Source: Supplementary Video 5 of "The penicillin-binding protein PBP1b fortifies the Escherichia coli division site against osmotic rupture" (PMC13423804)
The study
The authors ask what the cell wall synthase PBP1b (gene ponB) does in E. coli division, using mutants, electron tomography, atomic force microscopy and live imaging.

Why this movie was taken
It tests envelope integrity under osmotic stress. Cells in a microfluidic chamber at 37 °C are switched repeatedly between LB and dilute, salt-free 0.5×LB0N (ten times in 42 min). Strains follow one another, named on top: WT; ∆ponB; ∆ponB with sulA (SulA blocks division); ∆ponB producing long-isoform PBP1b with an R6E change; ∆lpoB (lacks PBP1b's activator); ∆ponA (lacks PBP1a). Panels: merge (left), phase contrast (centre), fluorescence (right). SYTOX Green, or propidium iodide for R6E, stains DNA released or exposed when the envelope breaks. One image per 10 s; the printed clock (min:sec) is expected to restart for each strain. Scale bar 2 µm.

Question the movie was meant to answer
Does the envelope of each strain stay intact during repeated osmotic shifts, and if it fails, when and where on the cell?

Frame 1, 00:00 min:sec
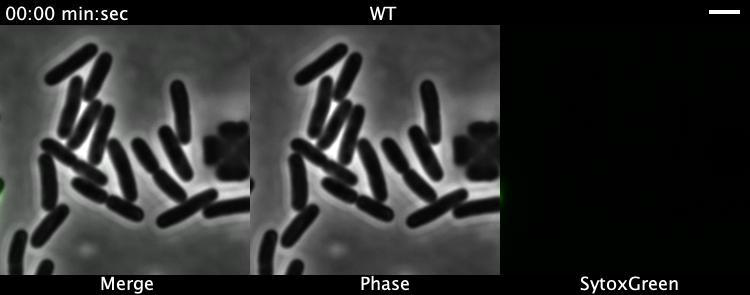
Each E. coli cell holds its cytoplasm under turgor, and the peptidoglycan sacculus, working with the outer membrane, keeps that pressure from bursting the thin inner membrane. The wall must stay closed while it is being remodelled. This is hardest at midcell, where the FtsZ-organised divisome builds septal peptidoglycan with FtsW–FtsI and PBP1b, which LpoB activates, while amidases split the septum to free the daughters. PBP1a, the related synthase, is linked mainly to elongation. A switch to dilute, salt-free medium draws water in and raises wall tension within seconds, before new synthesis can help much, so repeated shifts should expose weak places. SYTOX Green cannot cross an intact inner membrane, so its signal on DNA marks failure.

At the start, these wild-type cells look healthy. They are uniformly phase-dark, as expected of cells that have kept their dense cytoplasm, and are smooth rods without bulges or blebs. Several are caught in division: two pairs of daughters are still joined end to end at deep constrictions, so the site under test is present. SYTOX is essentially absent, apart from a faint glow at the field's edge, probably from an already permeable cell mostly out of view. This is the baseline for the mutants.

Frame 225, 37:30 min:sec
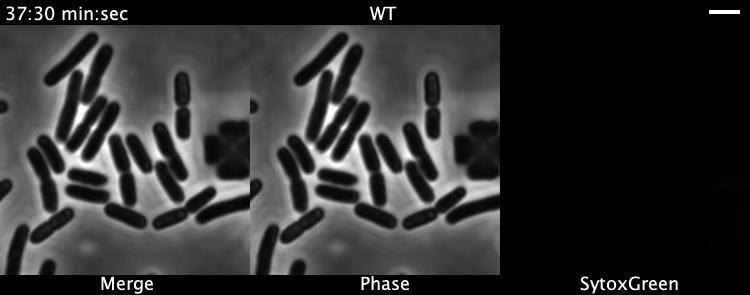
The wild-type cells keep dividing through most of the shift series without losing envelope integrity. The pair joined at a deep constriction at the start has separated by 12:30. Other cells that began as smooth rods notch by 6:00–12:30 and become two distinct daughters, so wall synthesis and septum splitting stay coordinated while turgor fluctuates. Elongation is modest for 37 °C, probably because the shifts and dilute medium slow growth.

No cell in view bulges, loses its dense body or gains SYTOX on its DNA. From about 28:30 a SYTOX cloud spreads in from the field's edge and peaks at 30:30, probably DNA from a lysed cell out of view, yet the cells inside it stay dark. It pulses weakly again at 34:30 and has nearly gone by 37:30. The first edge glow vanished within 30 s, so it may have been released DNA rather than a lasting permeable cell. Some interiors become paler in LB (12:30, 25:00, 37:30) and dark again in dilute medium (18:30, 31:00), without dye entry. This reversible change probably reflects osmotic contraction of the cytoplasm and the optics of the medium, not damage.

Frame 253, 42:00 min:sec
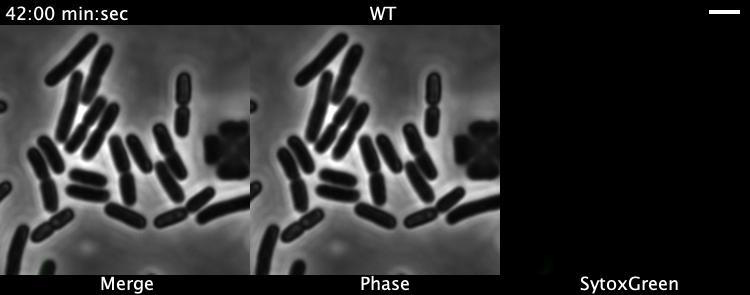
The wild-type cells act as elastic pressure vessels: they swell and recover without breaking. The last switch to dilute medium, at about 38:30, lengthens them together by a few per cent, and by 40:30–42:00 they have shortened again. This is far too fast and reversible for growth, so water probably enters in dilute medium, stretching the sacculus, then leaves on return to LB. Paler interiors accompany the short state and vanish in the swollen one, as concentration of the cytoplasm and the change of medium would produce.

Midcell notches flatten visibly during swelling, then reappear, slightly deeper in two neighbouring rods and one other cell. Septation therefore seems to continue, although shrinkage may exaggerate its progress.

Faint extracellular SYTOX haze returns at the edge from 38:00 to 39:30, then clears. A weak spot also persists at one cell cut off by the lower edge, perhaps slight leakage or adhering DNA. No fully visible cell lyses by 42:00.

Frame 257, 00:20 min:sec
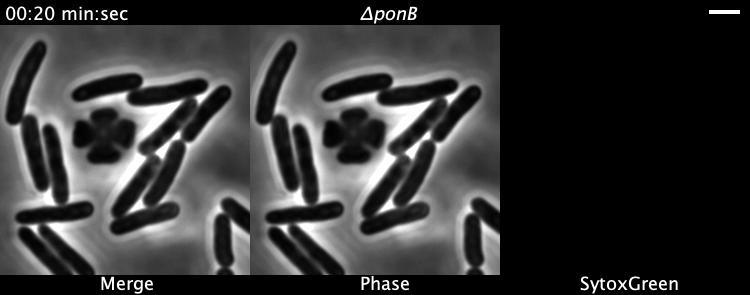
These are different cells, now lacking PBP1b, and they begin the test with intact envelopes. All the rods are phase-dark, none bulges, and SYTOX is absent, so no DNA in view is exposed to the dye. The sacculus can therefore be built and hold turgor without PBP1b. From other work, either PBP1a or PBP1b alone supports viability, so PBP1a probably supplies the missing bifunctional synthase activity here, beside RodA–PBP2 along the sidewall and FtsW–FtsI at the septum.

Rod shape is largely preserved, though several cells are slightly curved or uneven in width. Deep midcell constrictions are rarer than in the wild-type field, but with so few cells this may only reflect cell-cycle stage. Two rods meeting end to end have paler, patchy interiors, most clearly at their facing poles. This could be local cytoplasmic retraction from the wall, but they remain SYTOX-negative, so it is not evidence of rupture.

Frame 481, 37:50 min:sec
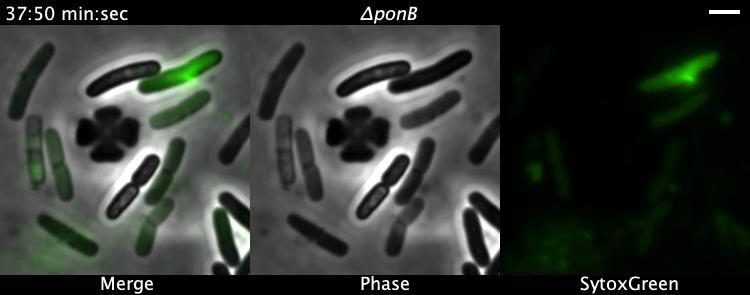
Without PBP1b, the cells grow and begin dividing, then lose envelope integrity one after another, which no fully visible wild-type cell did. The fully visible rods stay intact through 13:50, when several have notched at midcell. Failure then tracks the dilute, swollen periods: one rod is a pale ghost at 14:20, in the first image after a switch; another greys by 19:20, about a minute after the next, with a bleb beside midcell; others fail by 19:50, 26:50 and 34:50, several with constrictions. One more is empty at 20:20, just as LB returns. The spread over several cycles suggests that division stage decides which swelling is fatal. Septal peptidoglycan probably lags behind amidase splitting, so turgor breaks through there, although most rupture sites are not resolved.

Most ghosts stay rod-shaped, pointing to local breaches. One rod no longer shrinks on return to LB at 28:20, and by 28:50 a SYTOX plume lies beside its midcell before signal spreads along its still phase-dark body. This is probably its own DNA escaping near midcell, though DNA from the neighbouring ghost could contribute. A constricted rod also stops responding by 28:20 and greys by 30:50, so loss of the solute barrier can precede emptying. A deeply constricted cell is still intact at 37:50, so constriction does not kill at once.

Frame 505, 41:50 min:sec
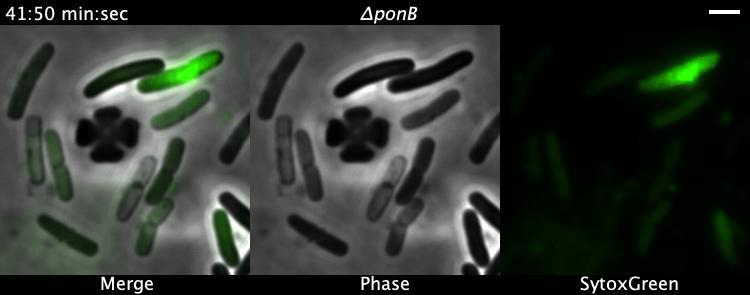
The deeply constricted ∆ponB cell bursts during an osmotic downshift. It lengthens and darkens as water enters at 38:20, and only 30 s later it is a pale ghost beside a spreading SYTOX cloud, probably its released DNA. Both halves empty, although the upper is paler, so they still shared cytoplasm or broke together at the septum. This fits a thin, under-reinforced septum giving way under turgor, but the breach itself is not resolved. The ghost keeps its two-lobed shape, so most of the sacculus holds. Having survived nine earlier swellings, the cell shows that failure depends on how far division has gone as well as on the shift.

The phase-dark SYTOX-positive rod barely changes length while its curved neighbour swells, as expected of a membrane that no longer holds back solutes. SYTOX dims in this rod and the ghosts together by 40:20, then returns once LB is back. The same dip occurred in earlier dilute periods, so it reflects the medium rather than resealing. The curved neighbour stays long and dark after LB returns, when it previously shrank and paled, and gains a faint signal by 41:20. Its barrier has therefore probably failed too.

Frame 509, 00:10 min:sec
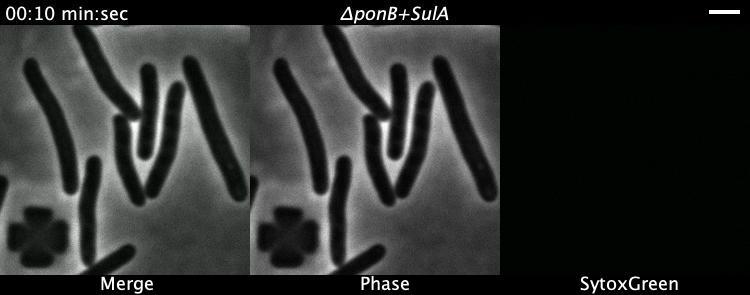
The cells still lack PBP1b, but they are a new set in which SulA blocks division, and they start with intact envelopes. SulA binds FtsZ and prevents Z-ring assembly, so septal synthesis and the amidase splitting coupled to it should not start. The cells fit this: none in full view has a clear midcell constriction, and several are longer than the ∆ponB rods, up to about 10 µm. They have therefore probably kept elongating without dividing, with PBP1a and RodA–PBP2 building the sidewall. Faint paler patches inside some cells may be separated nucleoids, since SulA does not stop chromosome replication.

All are phase-dark and SYTOX-negative, without bulges. This separates two explanations for the ∆ponB lysis: a generally weak wall should still fail here, whereas a weak septum should not. Greater length alone should not raise wall tension, which depends on turgor and cell radius.

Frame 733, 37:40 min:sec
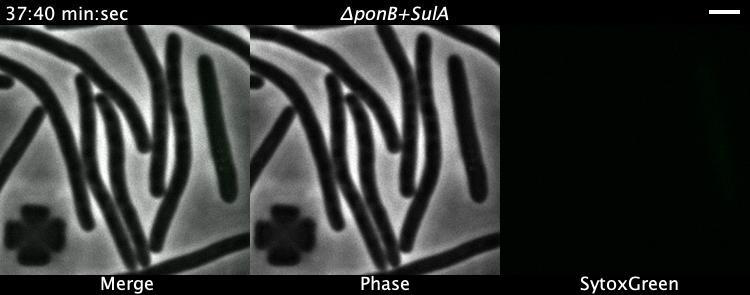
Without PBP1b but with division blocked by SulA, the cells keep elongating and hold their envelopes through most of the shift series. The two rods that started as a V roughly double in length, to about 11 and 14 µm, at nearly constant width and without a constriction. Sidewall synthesis, probably by RodA–PBP2 and PBP1a, therefore copes with repeated swelling. No cell in view bulges or turns into a ghost, whereas several dividing ∆ponB cells had lysed by this time. This favours a weak septum over a generally weak wall.

The exception is one long rod that does not grow at all: it starts at about 10 µm and measures about 9.5 µm at 37:40. It nevertheless swells by 3–4% in dilute medium and shrinks again in LB, so it still holds turgor. From 32:40 it carries very faint SYTOX along its length while phase-dark, so its inner membrane is probably leaking slightly, without bursting. Having stalled before the dye appeared, it was perhaps already impaired at 00:10. Since it shows no constriction, this leak need not be septal.

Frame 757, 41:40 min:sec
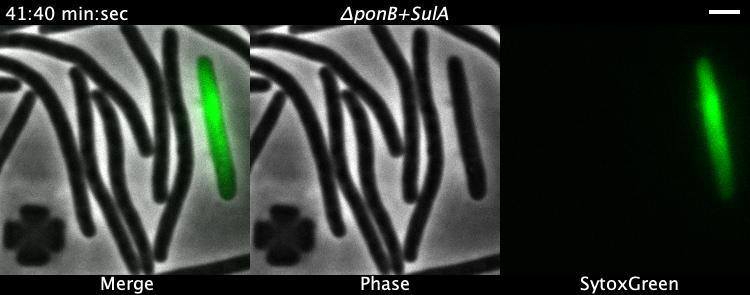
The filamentous ∆ponB cells survive another osmotic downshift, except for the stalled rod, whose inner membrane now fails as a barrier. Its neighbours lengthen together by 39:10, and the pale patches inside them disappear, as expected when water enters. They remain intact and SYTOX-negative at 41:40. The stalled rod lengthens as well, by about 3% (9.4 to 9.7 µm), and shortens on return to LB, so it still held turgor when the leak widened. Its faint SYTOX doubles within 30 s of the switch and rises about fivefold by 40:10. SYTOX on exposed DNA dims in dilute medium in the ∆ponB series, so this rise probably reflects dye entering a membrane under tension. The further threefold jump by 40:40 coincides with the return to LB, which brightens the dye by itself, and is weaker evidence of a larger leak.

The rod stays largely phase-dark, without ghosting or a large DNA cloud. This looks like permeabilisation with most of the cytoplasm retained, unlike the explosive ∆ponB lysis. From 39:10 SYTOX is brightest about a third of the way along the rod, and a tiny protrusion is visible there by 40:40: perhaps a sidewall breach, or simply denser DNA. With no constriction visible, this lone failure does not overturn the weak-septum explanation, but blocking division does not protect every cell.

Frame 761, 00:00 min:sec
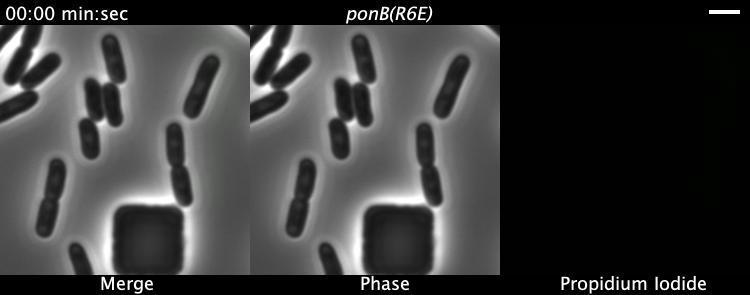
These are new cells making long-isoform PBP1b with the R6E change, and they start intact. Every rod is phase-dark, none bulges, and propidium iodide is absent. This dye is also excluded by an intact inner membrane, but its brightness should not be compared with SYTOX.

R6E swaps a positive for a negative charge in PBP1b's short cytoplasmic tail, far from its periplasmic catalytic domains. The enzyme may therefore still make peptidoglycan but lose a cytoplasmic contact. In the same study's reconstitution movies, adding the normal tail peptide clears FtsZ filaments from FtsA-coated membranes, whereas filaments persist with the R6E peptide, so the lost contact probably involves FtsA–FtsZ.

Division is under way: two pairs of rods, about 5 µm long, are joined end to end at clear midcell constrictions, and the many short rods, about 2.5–3 µm, are probably recent daughters. The cells can therefore constrict before the test. If these septa rupture, catalytic capacity alone is probably not enough to protect them; if they hold, the tail contact is dispensable here. The small pale patches inside several cells are probably nucleoids, not damage.

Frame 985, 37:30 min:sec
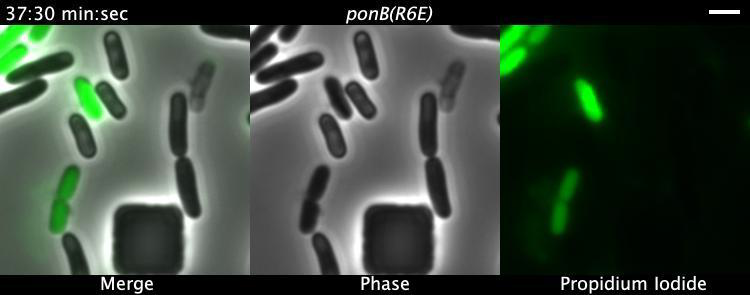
With R6E PBP1b, dividing cells break at midcell as they swell, so this enzyme does not reliably protect the envelope. At 10:00 one constricted pair is pale but dye-free; at 10:30, in the first image after a switch to dilute medium, it is swollen and dark, with a propidium iodide cloud beside it and a small protrusion just to one side of the constriction. Dye fills both halves over the next minute or two. Nucleic acid therefore burst out first, and dye then entered cytoplasm the halves still shared; they stay phase-dark, so much protein remains. In the same dilute period, a long rod notched at midcell throws out a protrusion at the notch by 12:00, with a dye cloud beside it, fills with dye at 12:30 and is a dye-poor ghost from 13:30. Both breaches lie at or beside the division site.

A short rod without an obvious constriction takes up dye at 23:00, 30 s after another downshift, and no longer shrinks in LB; it is bright by 29:00. Edge cells also fail. The other initial pair survives as two lengthening rods, so septal failure is not inevitable. Several short rods barely grow yet exclude dye. The tail change probably disrupts PBP1b's coordination at the divisome, but reduced enzyme level or activity would look the same here.

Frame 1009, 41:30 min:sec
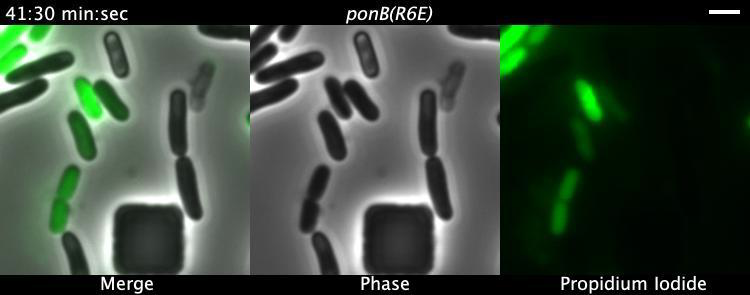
With R6E PBP1b, two of the short rods I counted as excluding dye now lose their inner-membrane barrier during one osmotic cycle. Both swell and darken with a third short rod by 39:00, as water enters, so all three were still osmotically responsive. By 41:00 the third has shrunk and paled, as expected on return to LB, but the two remain long and dark while propidium iodide appears in them, more strongly in one. An intact membrane makes a cell lose water when the medium becomes more concentrated; a leak to small solutes would abolish that response. The barrier therefore probably failed during or soon after swelling.

Neither rod shows a clear constriction or empties its cytoplasm, so these are leaks without a visible septal origin. They could start at a recently completed pole, but that is a guess. The joined long rods still exclude dye. Their neighbours' reversible paling suggests that osmotic state, not only nucleoids, contributes to the pale patches I noted at 00:00.

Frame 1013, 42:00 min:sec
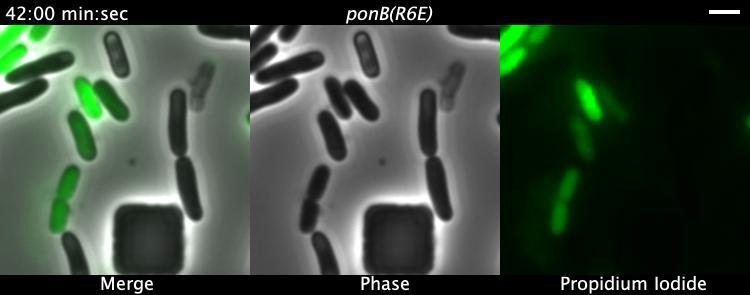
The two newly leaking R6E rods continue to take up propidium iodide: both are slightly brighter along their length at 42:00, while the constricted pair that leaked earlier looks about as bright as before. A general brightening of the image therefore does not explain the rise. The dye is probably still entering and binding nucleic acid through breaches that have not resealed. Both rods stay phase-dark and keep their length, so they are permeabilised but have kept most of their cytoplasm, unlike the emptied, dye-free ghost nearby. The weaker signal follows the outline of its own rod, so it is unlikely to be only glare from the bright neighbour.

The third short rod stays pale and dye-free, and the joined long rods also exclude dye. No new cell fails. The R6E series thus ends with both survivors and failures, and the late leaks still show no visible septal origin.

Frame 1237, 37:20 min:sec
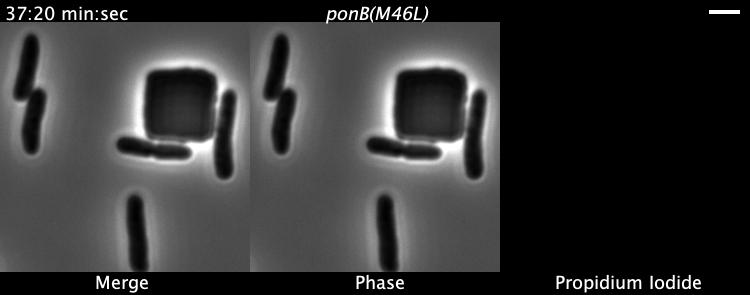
These cells carry a new change, M46L, and keep intact envelopes through most of the shift series. From other work, Met46 is the start site of PBP1b's short isoform, so M46L should leave only the long isoform, with its N-terminal tail unaltered. This makes the strain a natural comparison for R6E.

All rods in view stay phase-dark, without bulges or propidium iodide, from 06:20 to 37:20. The rod beneath the pillar, nearly smooth at 06:20, notches at midcell by 12:20 and becomes two slightly angled, closely apposed halves. Whether they have fully separated is not resolved, but the septum has held. The other rods elongate only modestly, so wall synthesis continues slowly.

The long isoform alone therefore appears sufficient here, which strengthens the idea that R6E disrupts a tail function, although only about five cells are visible and PBP1b levels are unknown. The completely dark dye channel could hide a weak leak, but not lysis.

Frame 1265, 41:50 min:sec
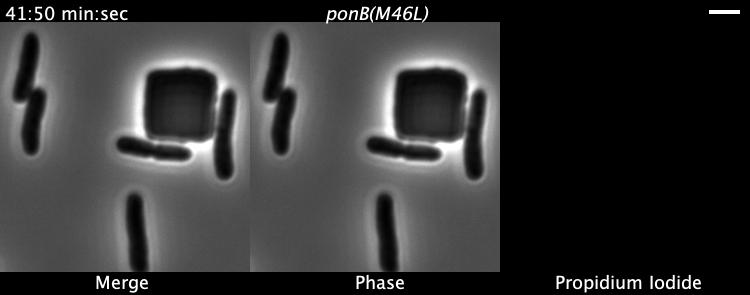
The M46L cells go through another osmotic cycle with their envelopes acting as intact, elastic barriers. The rod beside the pillar and the notched rod beneath it lengthen by a few per cent by 38:20, stay long through 39:50 and shorten again by 40:20. This fits water entering in dilute medium and leaving on return to LB. Shrinking on return requires a membrane that still holds back small solutes, which the leaking R6E rods had apparently lost. It therefore argues against the hidden weak leak I allowed for, at least in these two rods.

The notch softens during swelling and sharpens as the cell shrinks, and neither half loses its dense cytoplasm, so the division site has withstood the stretch. The half of the rod nearest the pillar pales while swollen, then darkens again; this may be dilution or optical interference from the pillar, but not lysis. Propidium iodide remains absent at 41:50, supporting the sufficiency of the long isoform with its normal tail, though in few cells.

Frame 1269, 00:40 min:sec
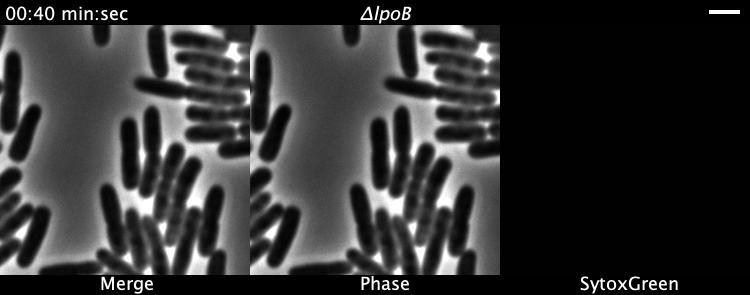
These new cells still make PBP1b but lack LpoB, and they begin with intact envelopes: every rod in view is phase-dark or only slightly pale, none bulges, and SYTOX is absent. From other work, LpoB is an outer-membrane lipoprotein that reaches through the peptidoglycan to PBP1b's UB2H domain and stimulates its synthesis. The strain therefore separates having the enzyme from having it activated. If these cells lyse like ∆ponB, unstimulated PBP1b is not enough to protect the septum. If they hold, basal activity suffices.

Division is under way before the test. Several rods are notched near midcell, including one at the centre and one reaching into the side-by-side stack, so septa should be exposed to the shifts. The paler, patchy interiors are mostly in tightly packed cells, so overlapping phase halos from neighbours probably contribute, along with nucleoids. Nothing changes measurably between 00:10 and 00:40, so this is the baseline.

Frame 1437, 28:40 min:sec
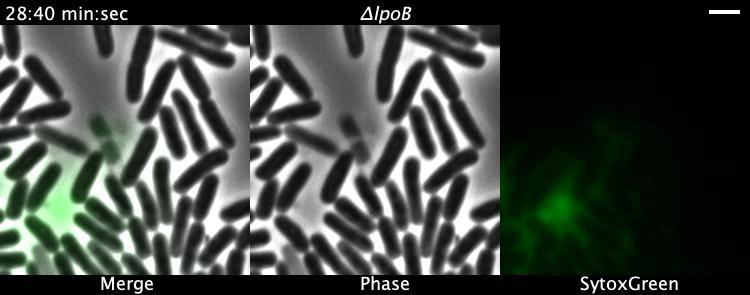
Without LpoB, most cells keep growing and dividing through the shifts, but a few lose their envelopes, so basal PBP1b activity appears to protect many septa, though not every cell. Several rods notched at the start become clearly separated daughters by 05:10–09:40, and the field fills as cells grow, divide and move.

The central notched rod is still undivided at 14:10, when dilute medium arrives and the cells swell. By 14:40 it is missing from its place, and a greyed rod with a pale gap at midcell and a faint round body beside it lies at the edge of the crowd, almost certainly the same cell with an extruded bleb. This resembles ∆ponB lysis and fits a septal breach opened by swelling, but the rupture itself is not resolved. Its two halves pale further by 28:40. A nearby rod also greys between 23:40 and 28:40, and another ghost lies in the lower crowd.

SYTOX haze strengthens by 19:10 and forms a new bright cloud by 28:40, probably DNA released by successive lyses. It fills gaps between cells that remain dark and dye-free. The stacked rods lose their patchiness as they spread apart, supporting optical crowding rather than damage.

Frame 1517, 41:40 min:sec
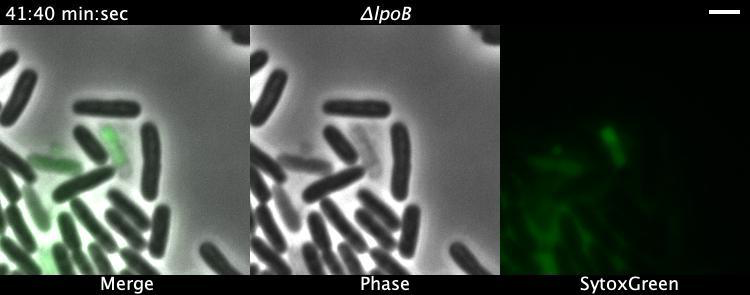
Without LpoB, envelope failure stays confined to a minority of cells: another rod greys at 31:10, about a minute after a switch to dilute medium, while most neighbours remain phase-dark and exclude SYTOX. A notched pair is still intact at 37:10, so unstimulated PBP1b appears adequate for many septa. Intact rods drift out of view as the crowd loosens, so this field cannot give a lysis rate.

The earlier two-part ghost keeps dense material in both halves until 38:10, then is almost empty 30 s later, as the medium becomes dilute, probably through a breach that never resealed. SYTOX marks its remnants at 37:10, dims in the dilute medium by 39:40 and is bright again at 41:40, so some DNA probably stays trapped. The medium explains the dip, as the extracellular haze fades too.

The two other grey rods keep smooth shapes without clear constrictions, and one shows weak SYTOX along its length. Their breach sites are unresolved, so not every failure here can be called septal. Intact rods lengthen by 39:40, showing that they still hold turgor.

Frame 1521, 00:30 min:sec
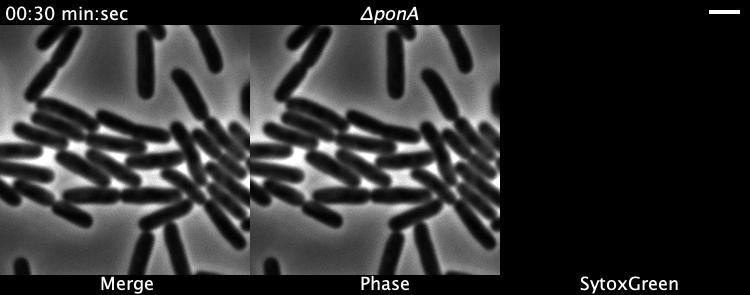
These are new cells lacking PBP1a but with PBP1b intact, and they begin with closed envelopes. All the visible rods are phase-dark, none bulges or has turned into a ghost, and SYTOX is absent. PBP1b therefore probably supplies the main bifunctional synthase activity, alongside RodA–PBP2 in the sidewall and FtsW–FtsI at the septum. In other work, ∆ponA cells were somewhat thinner, consistent with PBP1a's role in elongation, but no thinning is obvious here.

The strain asks whether lysis follows loss of either synthase or of PBP1b in particular. If these cells hold, the protective role is specific to PBP1b; if they lyse at division, total synthase capacity matters more. Septa are available for the test: one long rod near the edge of the crowd is clearly notched at midcell, another is bent with a shallower notch, and two rods meet end to end, though they may already have separated. Nothing changes measurably by 00:30, so this is the baseline.

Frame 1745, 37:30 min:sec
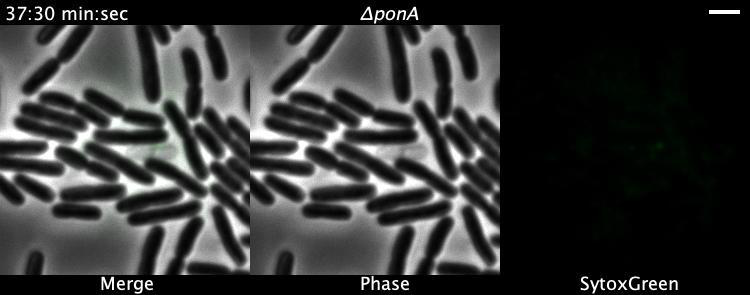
Without PBP1a, almost all the cells keep their envelopes while growing slowly and dividing, so PBP1b appears able to support septum closure under osmotic stress. The rod clearly notched at 00:30 becomes two distinct daughters by 06:30–13:00. A smooth rod above the crowd constricts deeply by 25:00–31:30, and another notches near midcell, yet both remain phase-dark and exclude SYTOX. This supports a protective role particular to PBP1b at division, rather than a simple need for both synthases.

The exception is one rod in the crowd, which bursts on swelling: it is dense and lengthened at 18:30, in the first image after a switch to dilute medium, and an almost empty, rod-shaped ghost at 19:00. It showed no clear constriction beforehand, so its breach cannot be called septal; a sidewall or polar weakness is possible, although a faint arc across the ghost near midcell could be a septum or a membrane remnant. SYTOX haze, probably its released DNA, fills the surrounding gaps at once, brightens most after LB returns at 20:30, peaks at 22:30 without another visible lysis, and largely disperses by 37:30, leaving a faint spot at the ghost. The change of medium probably explains part of the rise.

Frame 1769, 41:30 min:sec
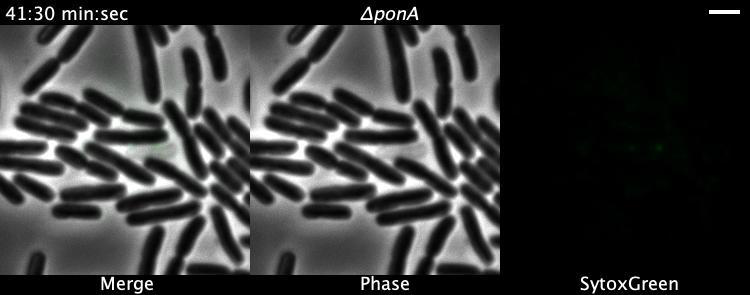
The ∆ponA cells pass through another osmotic cycle as intact, elastic vessels, adding no new lysis to the single ghost. By 38:30 the rods have lengthened together and closed the gaps between neighbours. They stay swollen to 39:30 and are short again by 40:30, consistent with water entering in dilute medium and leaving on return to LB. This recovery requires membranes that still retain solutes. The deeply constricted rod above the crowd keeps both halves dense and SYTOX-negative, so its septum has withstood the stretch with PBP1b but no PBP1a.

Packed cells look paler while swollen, probably from cytoplasmic dilution plus neighbouring halos; the link I drew in wild type between paleness and the short state is therefore not general.

SYTOX haze between cells strengthens slightly in LB up to 38:00–38:30, fades through the dilute period to almost nothing by 40:30, and begins to return in LB by 41:30, without a new lysis. The dye on exposed DNA therefore follows the medium, dimming when it is dilute. The persistent spot at the ghost probably marks trapped DNA.

